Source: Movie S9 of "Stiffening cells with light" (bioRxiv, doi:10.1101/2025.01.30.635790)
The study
The authors use profile microindentation, watching single cells from the side while they are pressed, to test whether exciting light-absorbing molecules in living cells affects the cells' mechanical properties.

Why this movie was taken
It belongs to the experiments with a photodynamic-therapy photosensitizer. A detached bovine aortic endothelial cell was incubated with Pheophorbide a encapsulated in polymer micelles; this compound generates singlet oxygen when illuminated. Transmitted light, 100x objective, one panel; no fluorescent marker is used as a readout. Left: a stiff micropipette holds the cell and is moved by a piezo stage. Right: the microindenter, a flexible micropipette ending in a glass bead; its deflection gives the force. In each numbered cycle the cell is pushed against the bead up to a preset force (3 nN for these cells), then withdrawn. Two cycles precede 10 s of UV and two follow it. Whether the UV period itself appears in the movie is not stated. Playback is accelerated 4x; no clock. Scale bar 5 µm. A companion movie shows the same protocol without UV.

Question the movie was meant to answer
How do the cell and the indenter behave in the indentation cycles before and after UV exposure, and do the cycles differ?

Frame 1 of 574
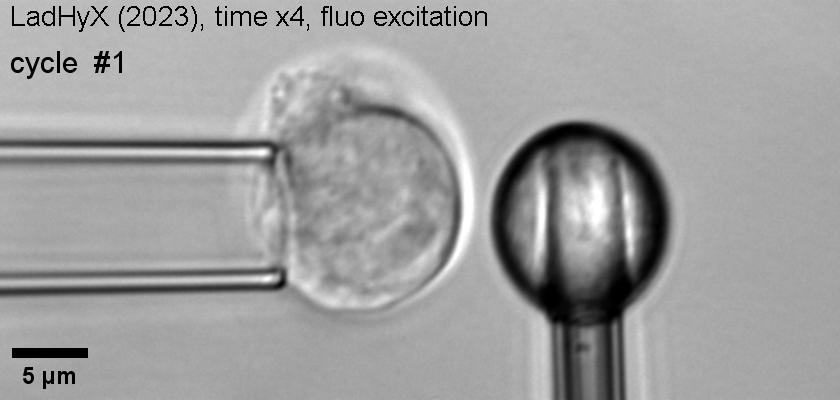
The endothelial cell, detached from its substrate, has rounded up and is held before its first indentation, so this is its mechanical baseline. Endothelial cells normally spread on the vessel wall, with stress fibres anchored at adhesions. In suspension they generally lose that anchorage, and a thin actomyosin cortex under the membrane pulls the cell toward a sphere. Here the cell is about 12-13 µm across, with a smooth free face toward the bead and granular cytoplasm, whose organelles give the contrast. Near the pipette rim, a rough, lumpy patch breaks the round outline; it is probably folded surplus membrane or small blebs left from detachment, and only a slight bulge of the cell enters the pipette mouth.

Pressing on the free face will test the cortex at first, then increasingly the cytoplasm and nucleus, while viscous flow and cortical remodelling set how the cell yields and recovers. The cell was loaded with Pheophorbide a, which on illumination should produce singlet oxygen that oxidizes nearby lipids and proteins. The question is whether that damage alters this resistance.

In cycle 1, a gap of about 2 µm separates the cell from the bead, so it is not yet loaded, and its intact outline shows no gross injury before UV.

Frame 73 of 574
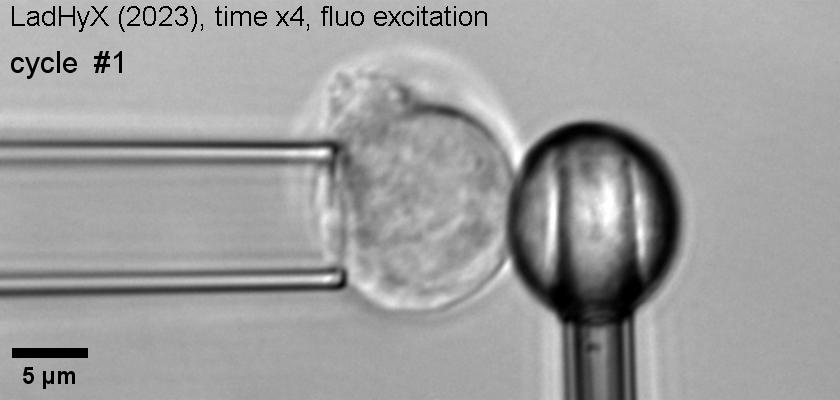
The cell now carries its first load and resists it while yielding, giving part of the pre-UV reference response. The cell crosses the gap and meets the bead at about frame 44. The pipette then keeps advancing, and the cell's free face flattens against the bead. By frame 73 the pipette has gone about 1.6 µm past contact: the bead has been pushed back roughly 0.7 µm and the cell has shortened by about 0.9 µm, so the cell still gives way more than the indenter does.

Just after contact the cell takes up most of the pipette's motion and the bead moves little; later the bead takes a growing share. This rising resistance is expected as a sphere sinks in and recruits more contact area, so it need not mean that the cortex itself is stiffening. The tensed cortex and the viscous cytoplasm beneath probably share the load.

The outline away from the contact stays smooth, the lumpy patch persists, and no new bleb appears, so the cortex seems to hold the membrane. Whether the deformation is reversible will show on withdrawal.

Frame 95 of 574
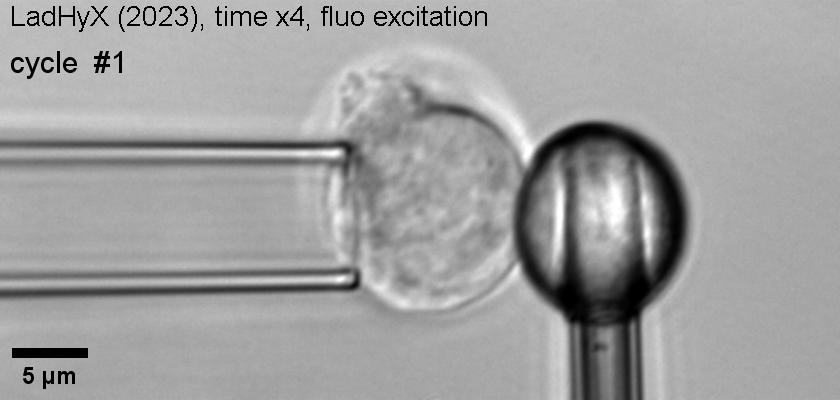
The cell reaches its peak load of cycle 1 at about frame 94, and by frame 95 unloading has begun. From frame 73 to frame 94 the pipette advances another 1.1 µm; the bead is pushed back by about 0.65 µm and the cell is squeezed by nearly 0.5 µm more, so the bead takes a little under 60% of the motion. At the peak the bead has moved almost 1.4 µm and the cell has shortened by nearly as much. By frame 95 the pipette has backed off about 0.25 µm and the bead about 0.2 µm, as expected if the 3 nN limit triggered withdrawal.

Most of this shortening lies near the contact, but granules deeper in the cell also shift toward the pipette by about 0.15-0.4 µm and the cell widens slightly. The load therefore reaches through the compressed cytoplasm, and perhaps the nucleus, rather than being carried by the cortex at the contact alone. The bulge inside the pipette barely moves, so the cell is compressed rather than pushed deeper into its holder.

No new bleb forms and the lumpy patch persists, so the cortex still holds the membrane at this load.

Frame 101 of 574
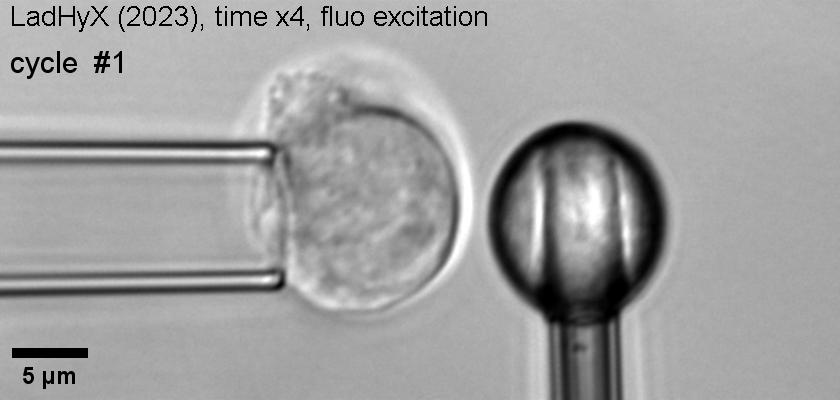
The cell springs back as the load is removed, so most of its cycle 1 deformation is reversible. The pipette now retracts about fifteen times faster than it advanced, about 5 µm in six frames. The bead gives up its whole deflection by about frame 97, while the cell regains nearly all of its 1.4 µm shortening; by frame 101 the face is round again, with no lasting dent.

Shape recovery this quick points to stored elastic energy, probably in the tensed cortex and the compressed cytoskeleton and nucleus, rather than slow active remodelling. A small viscous residue could still go unseen.

The cell also sticks briefly to the bead. At frames 98-99 the two still touch while the bead is dragged past its resting position, by about 0.4 µm at frame 99. They part by frame 100, and the bead jumps part of the way back but stays about 0.2 µm past rest. Pull-off adhesion is known for these cells in earlier microindentation work [PMC4746699]; here it amounts to nearly a third of the peak push. No tether is visible, so whether fine membrane strands still pull the bead at frame 101 is a guess.

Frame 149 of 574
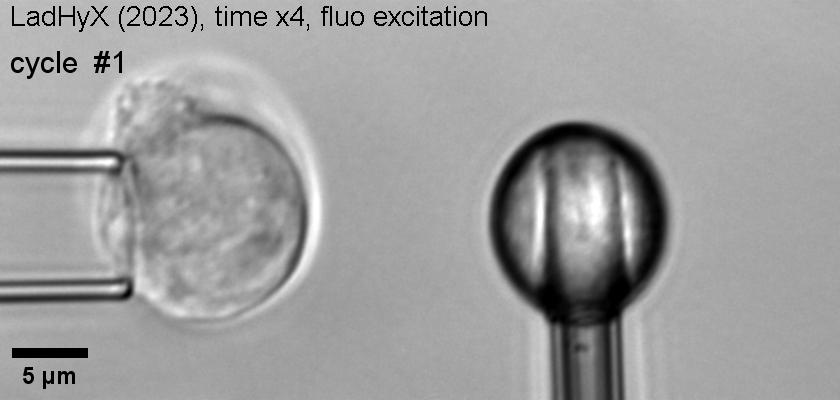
The cell is now unloaded and resting between indentations, and its recovery looks essentially complete. The pipette carries it about 10 µm further from the bead by frame 117, then holds it still through frame 149. Its length from pipette rim to free face stays constant within a few hundredths of a micrometre, and the face keeps its smooth curve. A large, slow viscous recovery should have appeared as continued lengthening during this rest, so its absence supports the mainly elastic reading of cycle 1, though residual stress could remain.

The bead settles more slowly: it creeps from about 0.2 µm to about 0.1 µm past rest and stays there. Fine, unseen membrane strands could still be pulling it, or the indenter itself may drift.

The granular cytoplasm keeps nearly the same pattern during the hold, with no streaming or swelling, so organelles are probably confined by the cytoskeleton and crowded cytoplasm. The lumpy patch and the small bulge into the pipette persist, and no new blebs appear, so the first load has left no visible injury.

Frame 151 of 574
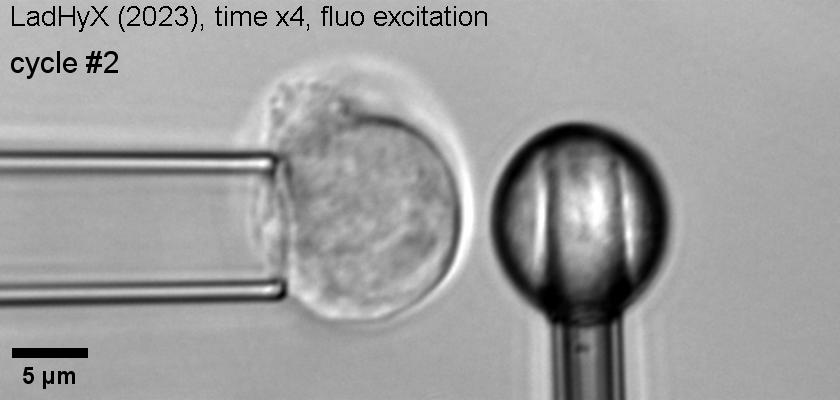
The cell begins cycle 2 unloaded and still rounded, so its first indentation has left no visible lasting change of shape. Between frames 150 and 151 it appears about 10 µm closer to the bead, just as the cycle label changes. This is probably a cut between recordings, so the true rest time is unknown.

The distance from pipette rim to free face, about 12 µm, matches the previous frame within measurement error, and the face stays smoothly curved. A gap of about 2 µm remains, much as at the start of cycle 1, so the cortex will meet the bead from nearly the same geometry. The granules are arranged slightly differently, perhaps because organelles moved during the unseen interval or the focus shifted.

The lumpy patch and small bulge into the pipette persist without new blebs. Cycle 2 can therefore test whether the pre-UV response repeats, or whether the first load left a mechanical change that shape alone does not show.

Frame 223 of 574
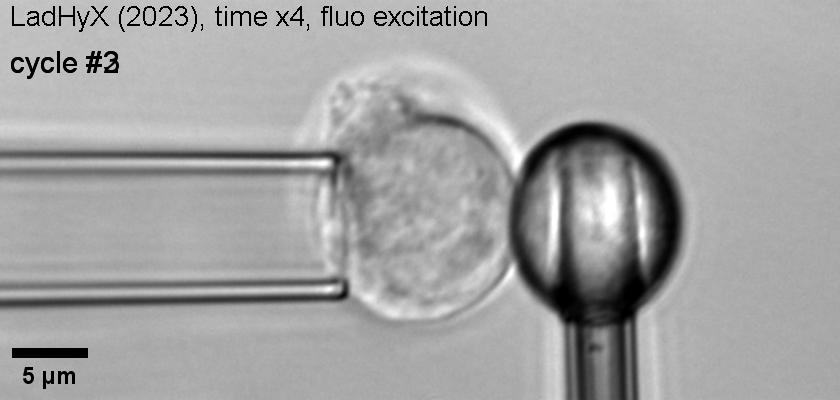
The cell is under load again in cycle 2, and it now resists more than it did in cycle 1, although by the protocol no UV has yet been given. It meets the bead at about frame 193, the same number of frames into the cycle as before. By frame 223 the pipette is about 1.7 µm past contact, close to its position at frame 73, but the bead has been pushed back almost 0.9 µm instead of 0.7 µm while the cell has shortened by only about 0.8 µm. At equal bead deflection the cell is now indented by roughly a fifth less.

The pipette's speed and the starting shape are nearly unchanged, so faster loading or a shortened cell cannot easily explain this. The first load may have prompted cortical actomyosin to tighten, or left internal stress that had not relaxed; a response to handling, or to transmitted light absorbed by Pheophorbide a, is also possible.

The free face flattens against the bead without new blebs. A "3" overlaps the cycle label from frame 192, but the continuous advance shows this is still cycle 2, so it is not evidence of UV exposure.

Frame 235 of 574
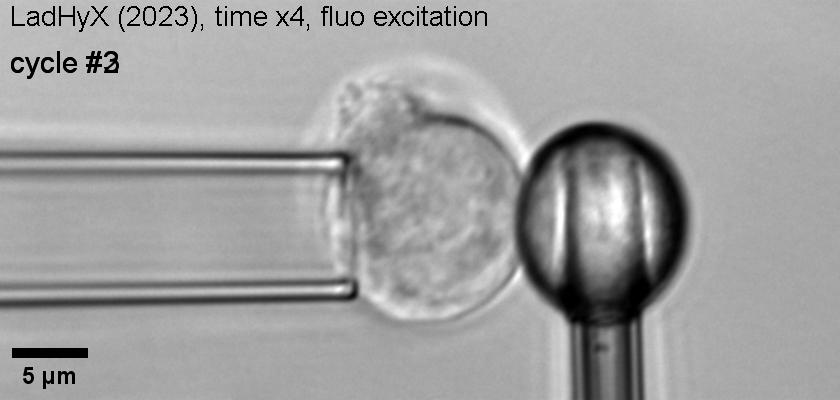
The cell is pressed to its cycle 2 peak and stays stiffer than in cycle 1. Between frames 223 and 235 the pipette advances steadily by about 0.6 µm. The bead is pushed back by roughly 0.4 µm and the cell shortens by only about 0.2 µm, so the bead takes a little over 60% of the motion, somewhat more than late in cycle 1. Bead deflection now totals about 1.25 µm, near the force limit, but the cell has shortened by only about 1.05 µm; at the same deflection in cycle 1 it had already given way by nearly 1.3 µm. The limit is also reached in about 42 frames of contact rather than 50.

Granules through the cell interior shift less than at equal load in cycle 1, so the cell body as a whole resists more, not just the spot under the bead. Higher cortical tension or a firmer cytoskeletal interior could both do this.

The bead moves smoothly with the pipette, without a sudden slip or drop, so nothing suggests that the cortex yields or tears from the membrane. The outline elsewhere stays smooth, without new blebs. Recovery cannot be judged yet.

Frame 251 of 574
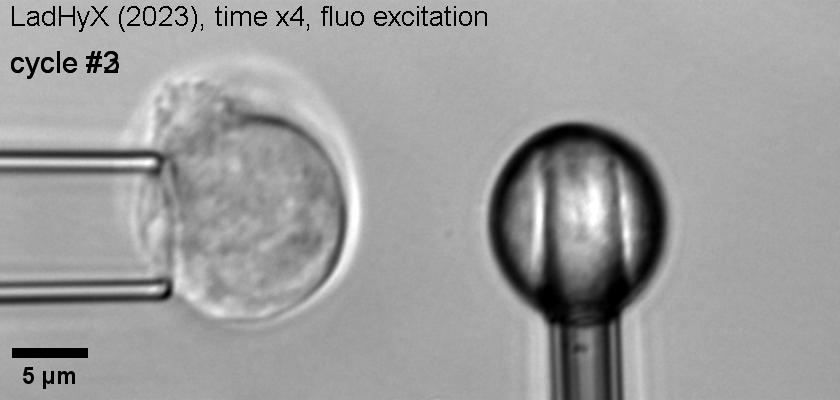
The cell recovers elastically again, so both pre-UV indentations end with no visible lasting dent. Withdrawal begins just after frame 235, the cycle 2 peak. By frame 238 the bead has given up nearly all of its 1.25 µm deflection while still touching the cell. They part by frame 240, with the cell about 1 µm longer and its face round. It lengthens no further as the pipette carries it away, so any slow viscous recovery is too small to see. This again points to energy stored in the tensed cortex and compressed interior.

Adhesion is weaker this time: at separation the bead is only about 0.1 µm past rest. It then drifts to about 0.2 µm past rest as the cell retreats and steps back slightly at frame 250, which a fine, stretched membrane strand giving way could explain, though none is visible. Repeated contact has therefore not strengthened the bond.

Separation comes about ten frames earlier in the cycle than before. Contact was made at the same phase, so the earlier turn-back reflects the cell reaching the force limit sooner, in line with its greater stiffness. The lumpy patch persists without new blebs. The pre-UV reference is thus already rising, not flat.

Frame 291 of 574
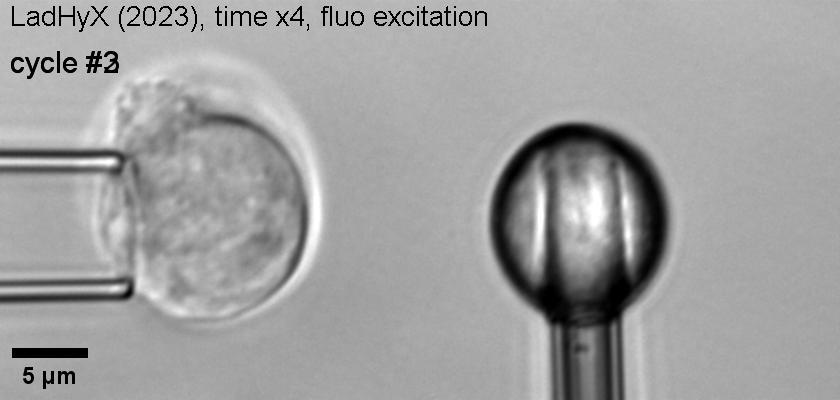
The cell is resting unloaded after cycle 2 and shows no further recovery or delayed reaction. The pipette carries it another 2.5 µm or so from the bead by frame 258 and then holds it still. Its length from pipette rim to free face stays the same within about 0.1-0.2 µm, and the face keeps its smooth curve. This extends the absence of visible slow recovery to a longer rest, as after cycle 1, though residual stress in the cortex could remain unseen.

The granules keep nearly the same arrangement during the hold, so the cytoplasm does not visibly stream or swell. The lumpy patch and the bulge into the pipette are stable, with no new blebs, which suggests that the cortex is still attached to the membrane and the cell is not grossly injured.

Nothing in the image marks UV onset, so this quiet period cannot be read as resistance to singlet oxygen. It mainly completes the mechanical reference.

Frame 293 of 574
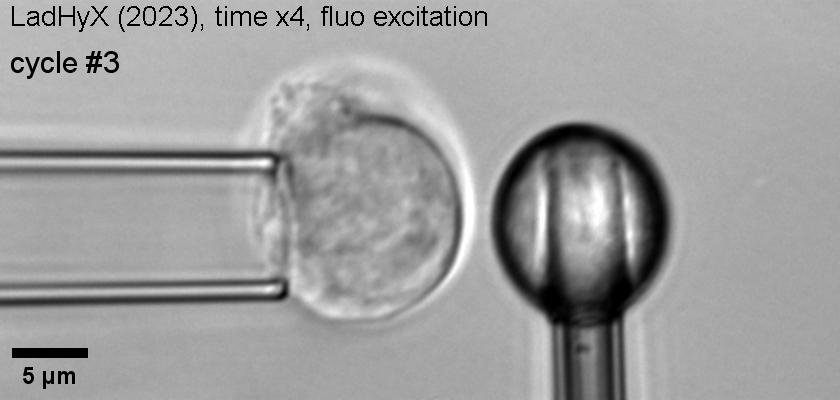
The cell enters cycle 3 with no visible gross injury, although by the protocol it should now have received its 10 s of UV. The exposure itself is not identifiable: between frames 291 and 292 the cell appears about 10 µm closer to the bead as the label changes, so a cut probably hides an unknown interval.

The cell still measures about 12 µm from pipette rim to free face, within error of its length before the cut. It shows no swelling and no new blebs, so its membrane and cortex probably remain largely attached and intact. The granules and lumpy patch are only slightly rearranged, which slow drift or focus could explain.

Singlet oxygen acts within a very short distance of where it forms, oxidizing lipids and proteins there. Such damage could crosslink or weaken the cytoskeleton, or trigger contractility, without yet changing shape. The gap is again about 2 µm, so the coming indentation can be compared with the pre-UV cycles.

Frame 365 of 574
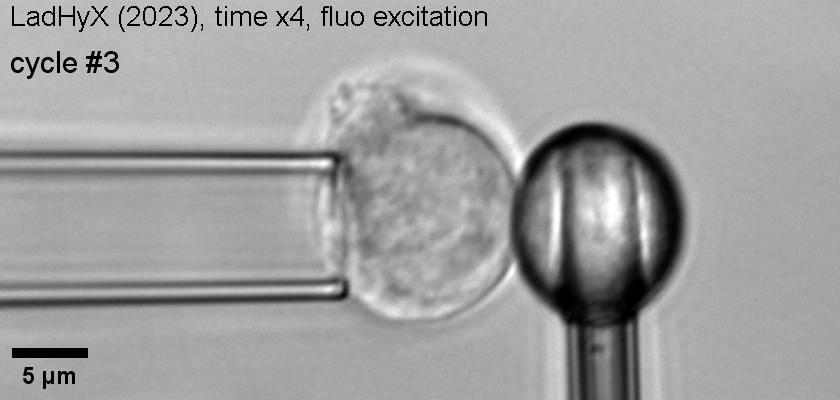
The cell resists its third indentation more strongly than either of the first two, and by the protocol this is the first load after UV. It meets the bead at about frame 334, at the same phase as before. By frame 365 the pipette is about 1.7 µm past contact; the bead has been pushed back almost 1 µm and the cell has shortened by less than 0.8 µm. At equal bead deflection its indentation is about 15% smaller than in cycle 2, and nearly 30% smaller than in cycle 1.

Singlet oxygen could stiffen a cell by crosslinking cytoskeletal proteins or by setting off actomyosin contraction. However, the rise from cycle 1 to cycle 2 was about as large and came before the scheduled exposure. The new step may therefore continue a trend already under way, from repeated loading, handling or dim transmitted light acting on the photosensitizer, and cannot be assigned to UV from this cell alone.

The bead again takes a growing share as the contact widens, so cortex and cytoplasm probably still bear the load together. The outline stays smooth, without new blebs, which argues against extensive detachment of membrane from cortex.

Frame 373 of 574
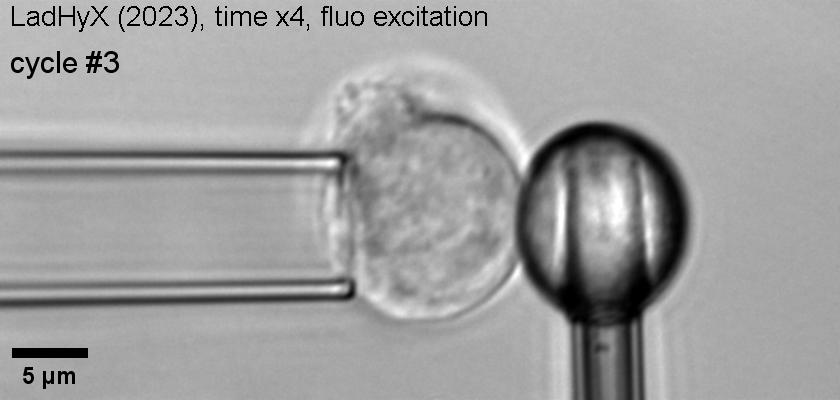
The cell reaches its cycle 3 peak load and hands even more of the added push to the bead than before. Between frames 365 and 373 the pipette advances steadily by about 0.45 µm; the bead is pushed back by 0.3 µm and the cell shortens by less than 0.15 µm. Over the late part of loading the bead's share is now about two thirds, up from just under 60% in cycle 1 and just over 60% in cycle 2, so the cell is stiffer near peak load as well as at first contact.

Bead deflection totals about 1.27 µm, close to the earlier peaks because the force limit is preset, but the cell has shortened by only 0.9 µm, against about 1.05 µm in cycle 2. Granules deep in the cell again move less, so the resistance is raised through the cell body; a tenser cortex or a firmer interior could explain it.

The bead rises without a slip or drop. A sudden yielding of the cortex, or its tearing from the membrane, is therefore unlikely. No new blebs form and the lumpy patch persists. Withdrawal has not begun, so elastic recovery remains untested.

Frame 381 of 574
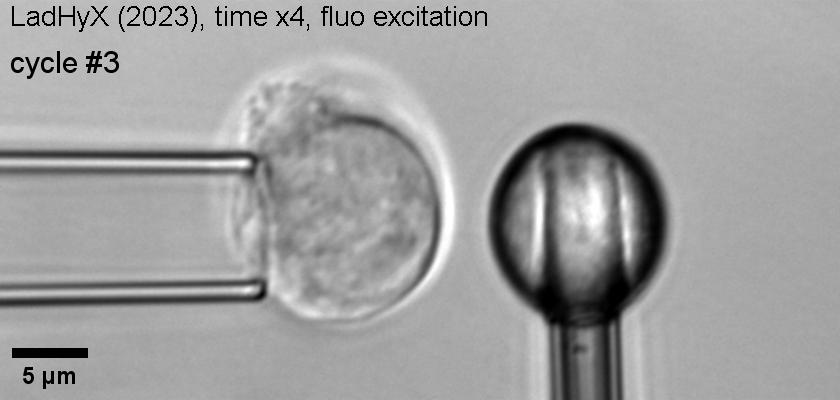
The cell recovers elastically in cycle 3 as it did in cycles 1 and 2, so the presumed UV exposure has not visibly made the deformation permanent. Frame 373 was the peak load. The pipette then retracts about 6 µm, and within roughly three frames the bead gives up its 1.27 µm deflection. The cell regains about 0.9 µm, returning to its resting length with a round face and no dent.

Damage that left the cortex fluid, or broke cytoskeletal crosslinks widely, should have slowed or limited this rebound. The tensed cortex and compressed interior therefore probably still store and return energy, though a small viscous loss would be missed.

The cell holds on to the bead as it leaves. The bead is dragged further and further past rest, to about 0.5 µm at frame 379, while a clear gap of about 1 µm has already opened; one frame later it has snapped back to just over 0.1 µm. A pull that grows across a gap and then fails suddenly suggests unresolved membrane tethers or adhesive strands breaking; fluid drag or vibration should not act this way. Pulling also occurred in cycle 1, though less far, so it cannot be ascribed to UV.

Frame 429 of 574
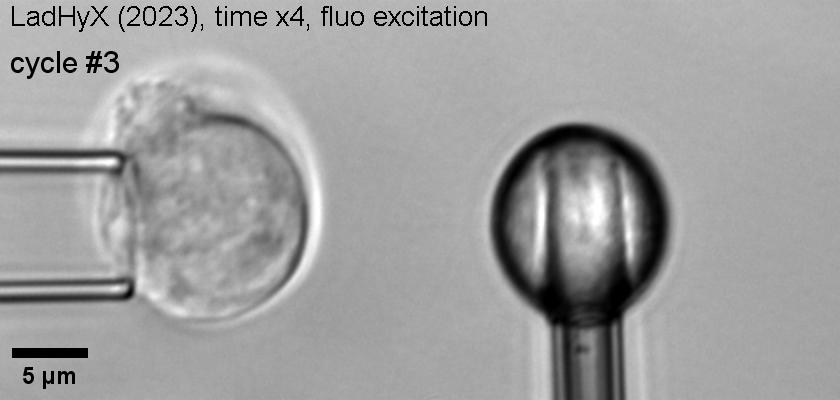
The cell rests unloaded after its third indentation and shows neither further recovery nor a delayed reaction. The pipette carries it almost 9 µm further from the bead by about frame 393 and then holds it still. The distance from pipette rim to free face does not change measurably, so the rebound was already essentially complete at separation, as it was in cycles 1 and 2.

The bead, still about 0.15 µm past rest at frame 381, returns to rest by about frame 401. A slow loss of the last unseen strands between cell and bead could release it, but drift of the indenter would look the same.

Strong oxidation of membrane lipids can cause leakage and swelling, and loss of membrane-cortex attachment can cause blebbing; neither appears here. In kidney epithelial cells given micelle-encapsulated Pheophorbide, membrane permeabilization starts with illumination, yet gross disruption takes tens of minutes [PMC10288265]. A smooth outline therefore does not rule out early membrane damage. The granules keep their arrangement and the lumpy patch is stable, so the cell remains largely intact over this short period.

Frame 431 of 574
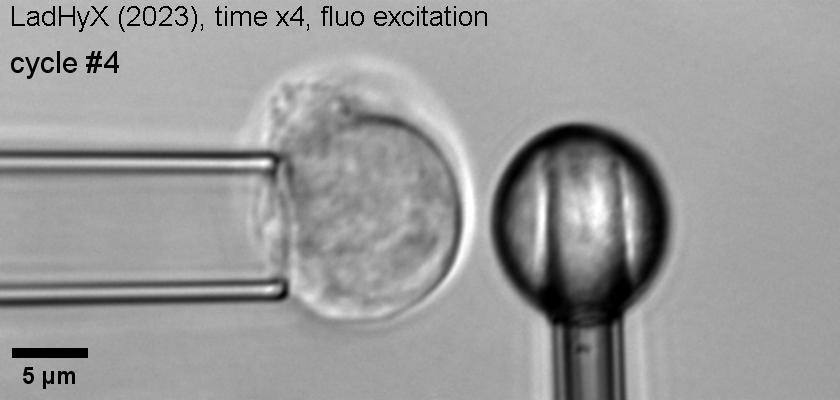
The cell begins its fourth and last indentation unloaded and still rounded, so neither the third load nor the presumed UV exposure before it has left a visible lasting change of shape. Between frames 430 and 431 the cell appears about 10 µm closer to the bead as the label changes, again probably a cut, so the time it had to react to singlet oxygen is unknown.

The cell still measures about 12 µm from pipette rim to free face, and the gap to the bead is again about 2 µm. The lumpy patch and the small bulge into the pipette persist, without swelling or new blebs, so cortical tension and membrane-cortex attachment are probably largely maintained. The granules keep a broadly similar pattern.

Cycle 4 therefore starts from nearly the same geometry as the others. It can test whether oxidative damage to lipids or cytoskeletal proteins, developing after the exposure, changes the cell's resistance or recovery without first changing its shape.

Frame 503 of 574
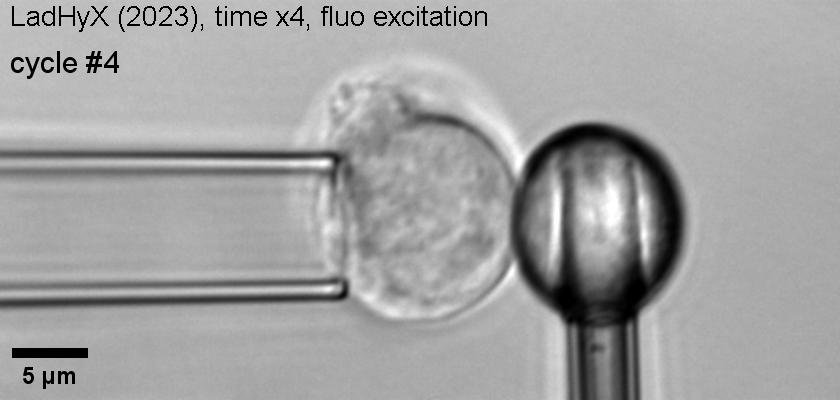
The cell resists its fourth indentation more strongly than any before it, so the stiffening has continued after the presumed UV exposure. It meets the bead at about frame 474, at the same phase as in the other cycles. By frame 503, the pipette is about 1.6 µm past contact; the bead has been pushed back almost 1 µm and the cell has shortened by less than 0.7 µm. At equal bead deflection the indentation is about 13% smaller than in cycle 3 and almost 40% smaller than in cycle 1.

The pipette's speed, the gap at the start and the cell's resting length are nearly the same as before, so the change lies in the cell's resistance, not in how it was loaded. Progressive actomyosin tensing, or oxidative crosslinking of cytoskeletal proteins, would raise resistance in this way; widespread breakdown of the cortex would lower it, so that outcome is not seen. The step is similar in size to the earlier ones, with no obvious jump at the presumed exposure.

The lumpy patch persists and no new bleb appears, so the membrane probably stays anchored to the cortex. Peak load and recovery remain to be compared.

